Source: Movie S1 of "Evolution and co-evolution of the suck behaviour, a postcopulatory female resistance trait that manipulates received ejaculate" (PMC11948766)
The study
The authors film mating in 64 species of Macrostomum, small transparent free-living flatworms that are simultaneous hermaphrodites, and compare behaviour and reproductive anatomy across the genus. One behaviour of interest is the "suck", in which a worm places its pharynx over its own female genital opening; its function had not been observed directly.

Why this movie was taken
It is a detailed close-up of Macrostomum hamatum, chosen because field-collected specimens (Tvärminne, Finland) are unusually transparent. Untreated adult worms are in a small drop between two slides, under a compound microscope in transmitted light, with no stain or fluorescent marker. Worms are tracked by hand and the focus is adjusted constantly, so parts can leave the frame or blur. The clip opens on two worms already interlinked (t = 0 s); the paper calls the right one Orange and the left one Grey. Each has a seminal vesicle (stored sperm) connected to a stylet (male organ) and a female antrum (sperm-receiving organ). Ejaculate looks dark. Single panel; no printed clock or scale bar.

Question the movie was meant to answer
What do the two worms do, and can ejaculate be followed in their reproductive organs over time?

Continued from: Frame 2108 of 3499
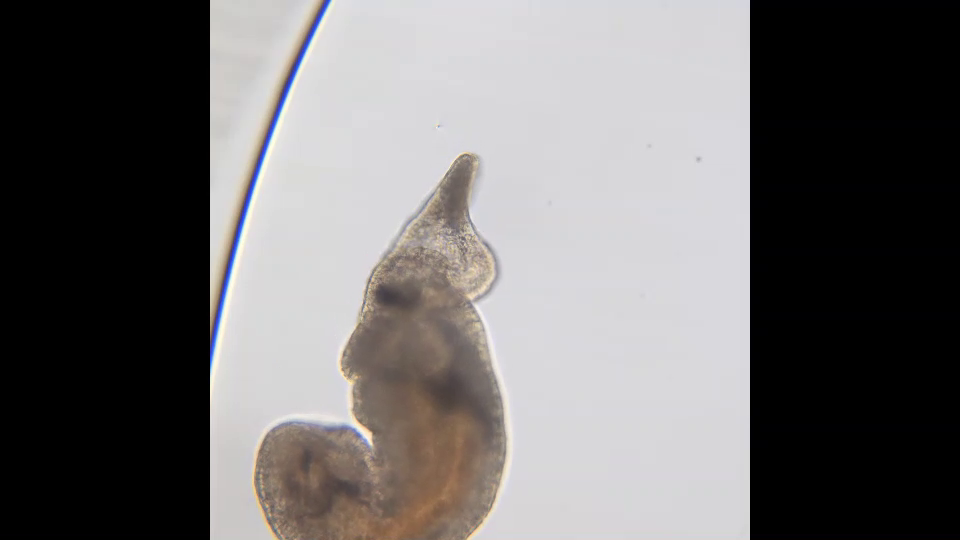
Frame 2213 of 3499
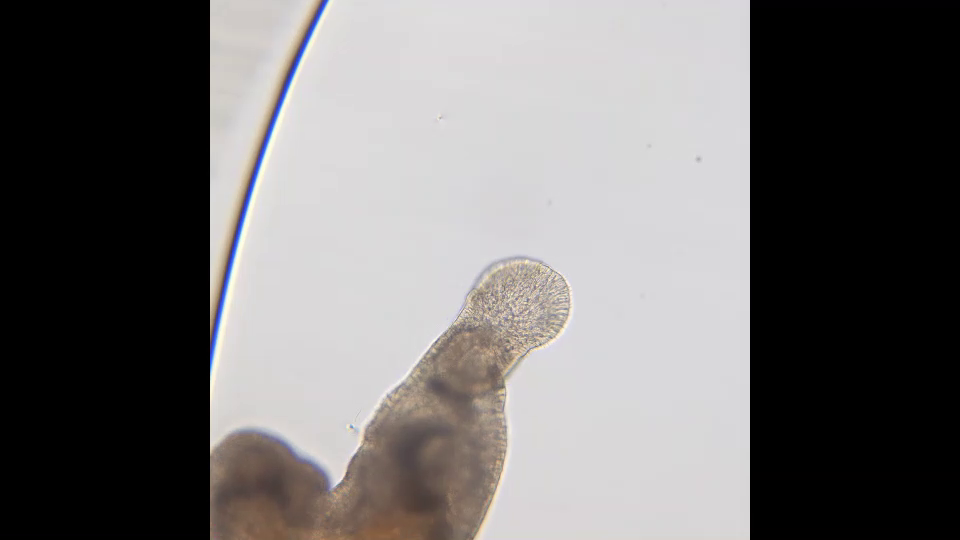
Grey rolls about its long axis and draws itself forward, still without sucking. Its front half uncurls quickly, then bends again more slowly toward the flank opposite the lobe; its mouth region is out of view at the end and the presumed antrum stays uncovered. Meanwhile the narrow tail opens into a broad, granular plate with a finely striped rim, as rotation and probably muscle relaxation flatten it. The rim suits adhesive papillae and the grains probably gland secretions, but this tail is not visibly gripping.

The roll carries the lobe from the flank onto the body, where it probably makes the rounded, dark-edged patch between the smaller dark store and the tail plate; a separate gland chamber is less likely, since the lobe looked much the same when it lay over the tail earlier. The roll also restores the dark arc around its pale oval, so the recent changes in that arc came largely from viewing angle, not loss of ejaculate. Neither dark store clearly empties.

A fine tuft stays put while Grey slides past, further supporting debris over protruding sperm.

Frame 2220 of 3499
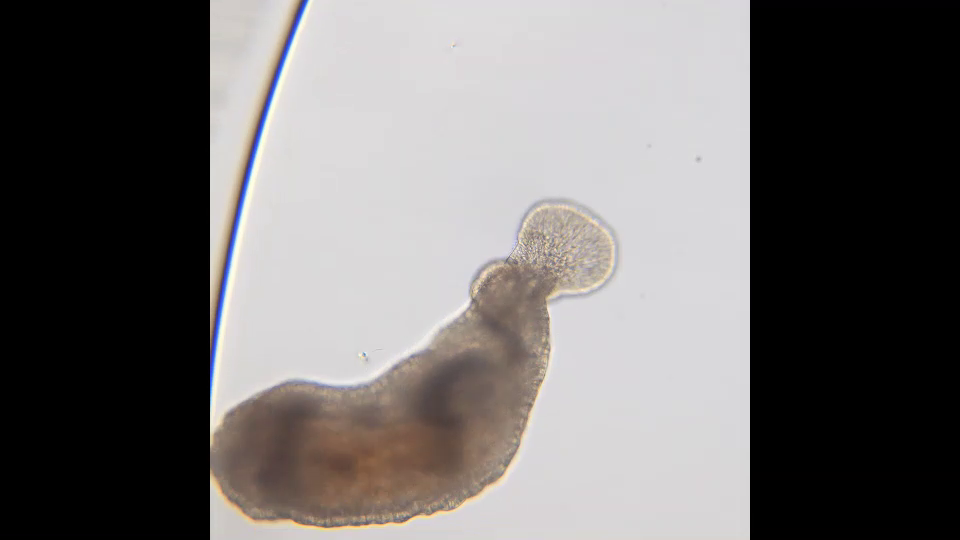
Grey opens its sharp fold and rolls its rear in what looks like one quick movement, still without a visible suck; the whole field jumps at the same moment, so a skip in the recording may exaggerate the speed. The deep notch between front half and flank smooths into a shallow curve, while the far flank stays scalloped where the body wall is probably shortened. Muscle on the inner side of the fold probably relaxes as the rear twists. The tail plate turns with this roll into a broad fan set off by a narrow waist.

The lobe now projects as a rounded knob just in front of the tail plate, on the same flank as the concave bend, so my description of Grey bending away from the lobe was probably specific to that viewing angle. Grey's head is not visible and could be tucked beneath the thick, blurred front region, so a developing suck posture is possible but unproven.

The dark arc persists, though its pale oval loses contrast, and the smaller store becomes a slanting band. Rotation and defocus explain both better than ejaculate movement over so short an interval.

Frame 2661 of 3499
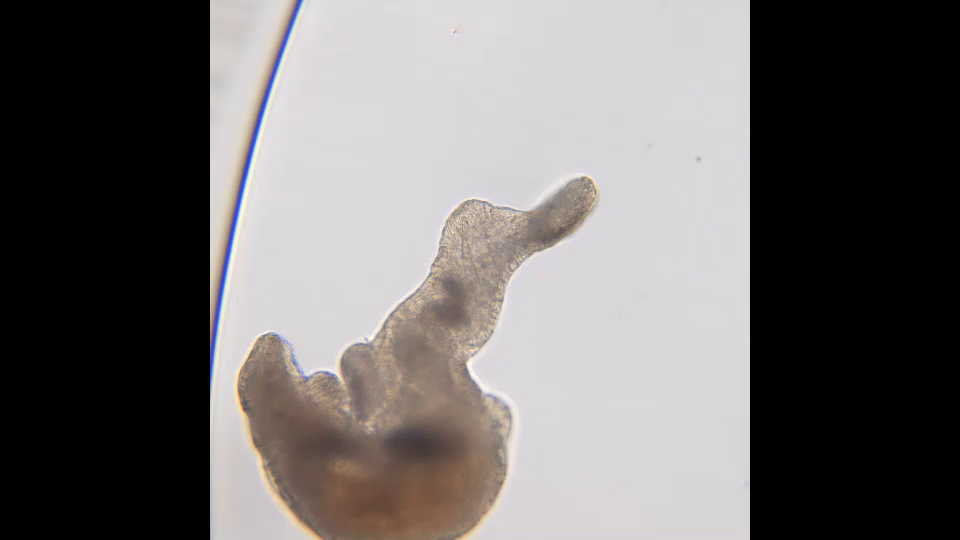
Grey folds toward its lobe-bearing flank and holds a posture that is very probably a suck, after material appears at its presumed female opening. The front half first tapers and swings in. A rounded chamber then bulges from the body wall ahead of the lobe within about 25 frames, before anything touches it. The lobe stays in profile throughout, so this is protrusion rather than roll, probably the antrum squeezed outward by muscle. A bump rises just behind the head tip, where Macrostomum has its mouth and pharynx, and swings toward the bulge.

As the two approach, fine specks on the bulge grow into a loose granular tuft in the gap, while the older debris fleck stays visible elsewhere. The tuft is plausibly sperm or secretion leaving the opening. In M. hamatum, contraction has been reported to push sperm partly out of the antrum before the mouth arrives (PMC8802240). The mouth bump then covers the tuft and stays pressed there for over 250 frames, to the end of the interval. Swallowing cannot be seen.

The rear stretches, separating two linked dark bodies, probably parts of the seminal vesicle, which persist. The dark band lies ahead of the bulge, so it is not the protruded chamber's content. The tail plate folds edge-on into a rod.

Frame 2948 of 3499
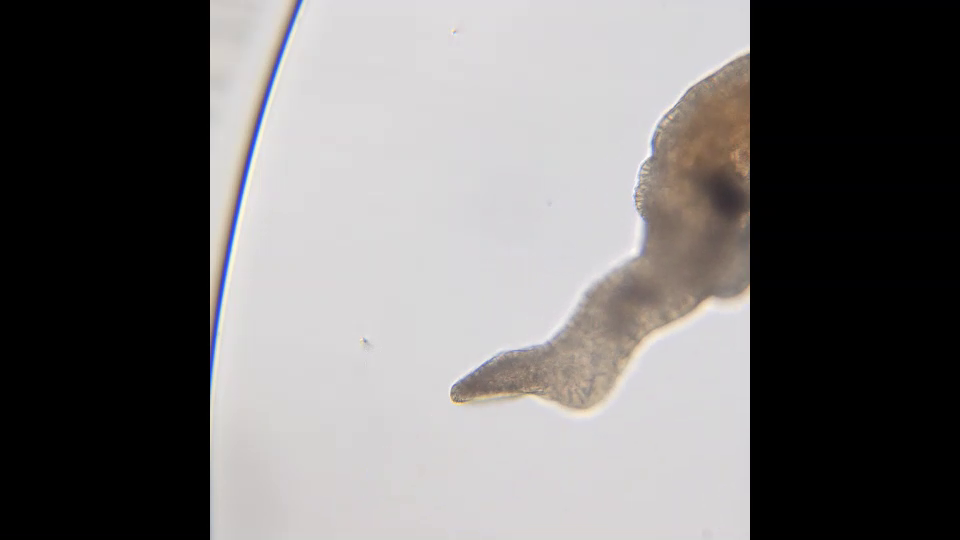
Grey ends the suck-like contact early, then straightens and crawls off. As the surfaces part, the bulge stays with the rear body and the mouth bump with the front half, and the granular tuft no longer shows on either. Swallowing would explain its loss, but smearing inside the fold would too. The bulge stays swollen after contact ends, so internal pressure probably supports it; it had also swollen before contact, so suction was not needed to start it. Dark material remains along its outer part, so if that is ejaculate, removal was incomplete.

As Grey's tail turns, a fine, tapering tube with a blunt, slightly curved tip comes into focus inside the lobe, running toward its end from the side of the two dark bodies. This fits the stylet, with the dark bodies as sperm stores behind it. The lobe is therefore probably the male genital region, and its placement on the partner during copula fits stylet insertion.

The dark band lies ahead of the bulge and persists; developing eggs are possible. Grey's head end then doubles under briefly, extends, and leads the body away, leaving a low swelling where the bulge probably was.

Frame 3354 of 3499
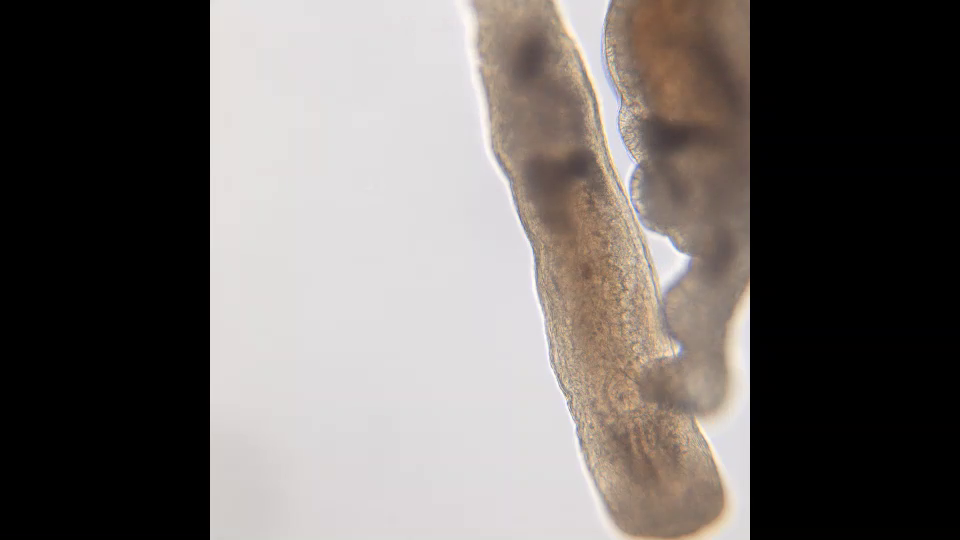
Grey, probably, crawls out of view and is found again gliding head first; then a second worm, presumably Orange, arrives and the two touch, without recoupling. Identity is uncertain after the gap, but the first worm has a chamber behind the gut and a lobe near the tail, as Grey did.

At first its flanks are smooth and the chamber lies as a round shadow in the midline. As the worm turns, the chamber becomes a rounded flank bulge within about a dozen frames, with a small bump opposite. The tail plate was face-on before and the lobe comes into profile after, so a roll probably reveals the bulge, though renewed protrusion could add to it. The bulge is greyish, continues into the body, and is distinct from the very dark band ahead at the gut's rear, which suits an antrum that had earlier been pushed outward. Both worms have such a band plus a separate dark body toward the tail, so the band is probably not simply ejaculate from this mating; eggs could contribute.

The newcomer slides past quickly, smooth-flanked, while Grey shortens, wrinkles and hooks its tail over the newcomer's front end, near its presumed pharynx. This could be renewed mating contact or a chance encounter. Neither worm sucks, and no ejaculate visibly moves.

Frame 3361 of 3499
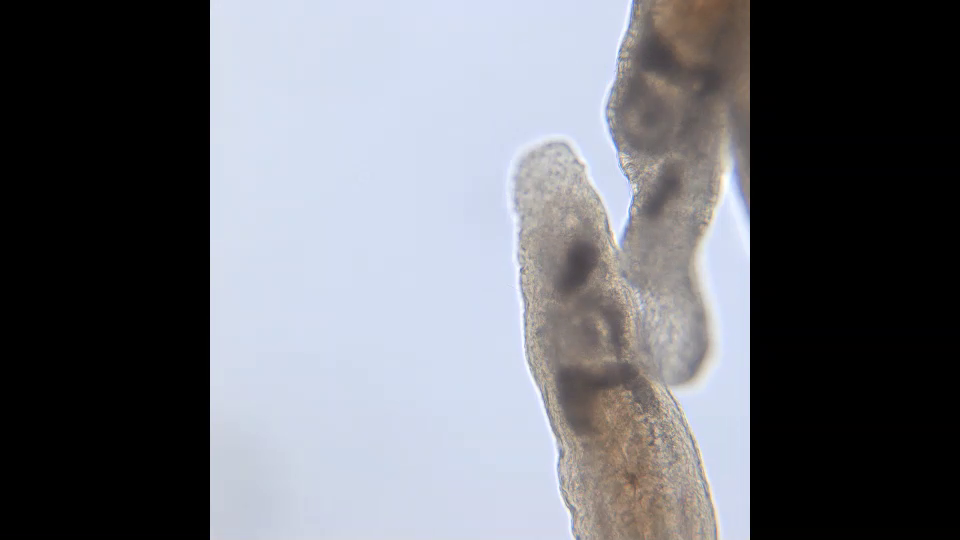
Grey, if its identity holds, unhooks its tail from the newcomer, so the hook did not become a mating grip. The two now lie tail to tail, facing opposite ways, with Grey's flattened tail partly behind the newcomer's flank. This resembles the start of tail alignment, but neither worm coils or visibly engages a lobe, so passing contact remains possible. The change happens within a few frames as the lighting shifts, so a cut may exaggerate its speed.

Sharper tissue shows one sequence in both worms: a dark band at the gut's rear, a rounded greyish chamber, a compact dark body, then the tail plate. This order supports chamber as antrum and dark body as seminal vesicle, both still dark and so not visibly emptied. Grey's chamber bulges its flank and holds a darker centre; this could be received ejaculate, but a fold or developing egg would look similar. A blurred surface beside Grey may be its front half folding back, but no suck is visible.

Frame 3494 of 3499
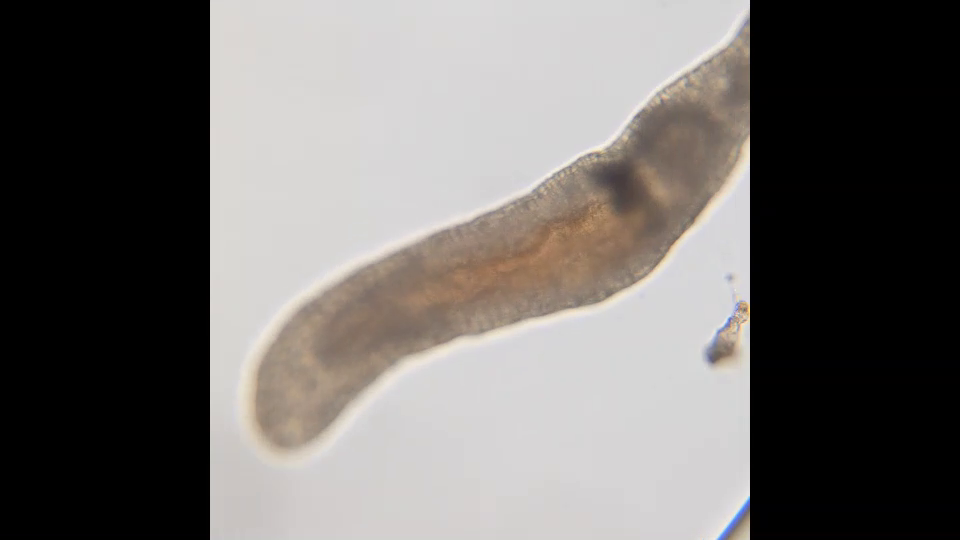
The pair separates without visible recoupling, and one worm then glides back head first. Just before they part, the two tail tips meet end to end; the newcomer then slides away while Grey, if identified correctly, keeps its tail extended. No lobe is seen to engage and neither worm coils, so the alignment was more likely passing contact than a start of mating, though the worms could have interacted out of view. A rounded body end beside Grey at the field edge may be its own front half folded back, but its pharynx is not visible against the chamber, so another suck cannot be claimed.

The returning worm advances steadily with its body extended and only gentle bends, which suits ciliary gliding steered by body-wall muscle. Whether this is Grey or Orange cannot be settled.

The stretched body shows the gut ending at the dark band, followed by a large rounded chamber, with another dark patch just visible toward the tail. The chamber, plausibly the antrum, has a broad dark arc around a paler centre. Ejaculate along its inner wall could look like this, but so could a thick wall or a developing egg. No ejaculate is seen moving between the worms or leaving a chamber here.

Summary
Macrostomum worms can give and receive sperm in one mating: muscle drives stored sperm from the seminal vesicle through the stylet into the partner's antrum. No frame rate or clock is given, so times are frame numbers. Grey and Orange begin in copula (frame 1) and stay joined past frame 1534, repeatedly coiling and uncoiling their front halves while their rears remain coupled. By frame 659 only the tail regions connect them; each tail carries a compact dark body, probably a seminal vesicle, and a rounded lobe pressed on the partner. They uncouple at about 1537 to 1549. Grey, alone, shows a dark band behind the gut, a dark-rimmed chamber (probably the antrum) and the dark vesicle in sequence. It bends and rolls, then folds toward its lobe-bearing flank. The chamber bulges out at about 2317 to 2341, a granular tuft appears on it at about 2377 to 2401, and the mouth region covers it until about 2677. Grey then crawls off. Two worms, probably the same pair, later touch without visible recoupling, and one glides alone at 3494.

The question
The behaviour is clear: prolonged, apparently reciprocal copulation, separation, then a suck in Grey lasting roughly 270 frames. The mouth itself is not sharply resolved, but position, posture and duration all fit.

Ejaculate can be followed only in part. Dark vesicles persist in both worms, and I saw none clearly empty and no ejaculate pass between partners; the movie opens with the worms already joined, so transfer may have begun earlier. The best evidence comes at the suck: material plausibly including sperm emerges on the protruding chamber, is covered by the mouth region, and is no longer visible when the surfaces part. This supports ejaculate removal, but swallowing is not seen, the material is not labelled, and dark content remains in the bulge afterwards. Rotation, focus, gut and eggs prevent measuring how much was lost.

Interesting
1. *The chamber protrudes before the mouth arrives.* The bulge and the tuft both precede contact, so the recipient's own muscle may start expulsion, with suction finishing it. A published personal communication reports the same in M. hamatum: contraction partly pushes sperm out before the mouth is placed (PMC8802240). Confidence is high for the order of events and moderate that the tuft is ejaculate. Filming recipients mated to donors with labelled sperm would test it.

2. *The lobe probably houses the stylet.* Straight lines run down Orange's lobe to Grey's surface (1495 to 1537), and a tapering tube with a blunt tip is resolved in Grey's lobe (2683 to 2719). The lobe may both anchor the partner and deliver sperm. Confidence is moderate to high for the stylet, low for anchoring; fixing pairs in copula and sectioning them would show what enters the partner.

3. *The tail plate changes shape and function.* It folds narrow, hooks, and opens into a granular fan (2220), while tail tips came free without ending copulation. Tail adhesion may therefore help alignment more than it secures the union. Confidence is moderate for the flexibility and low for this role; disrupting adhesive-gland genes and measuring copulation success would test it.

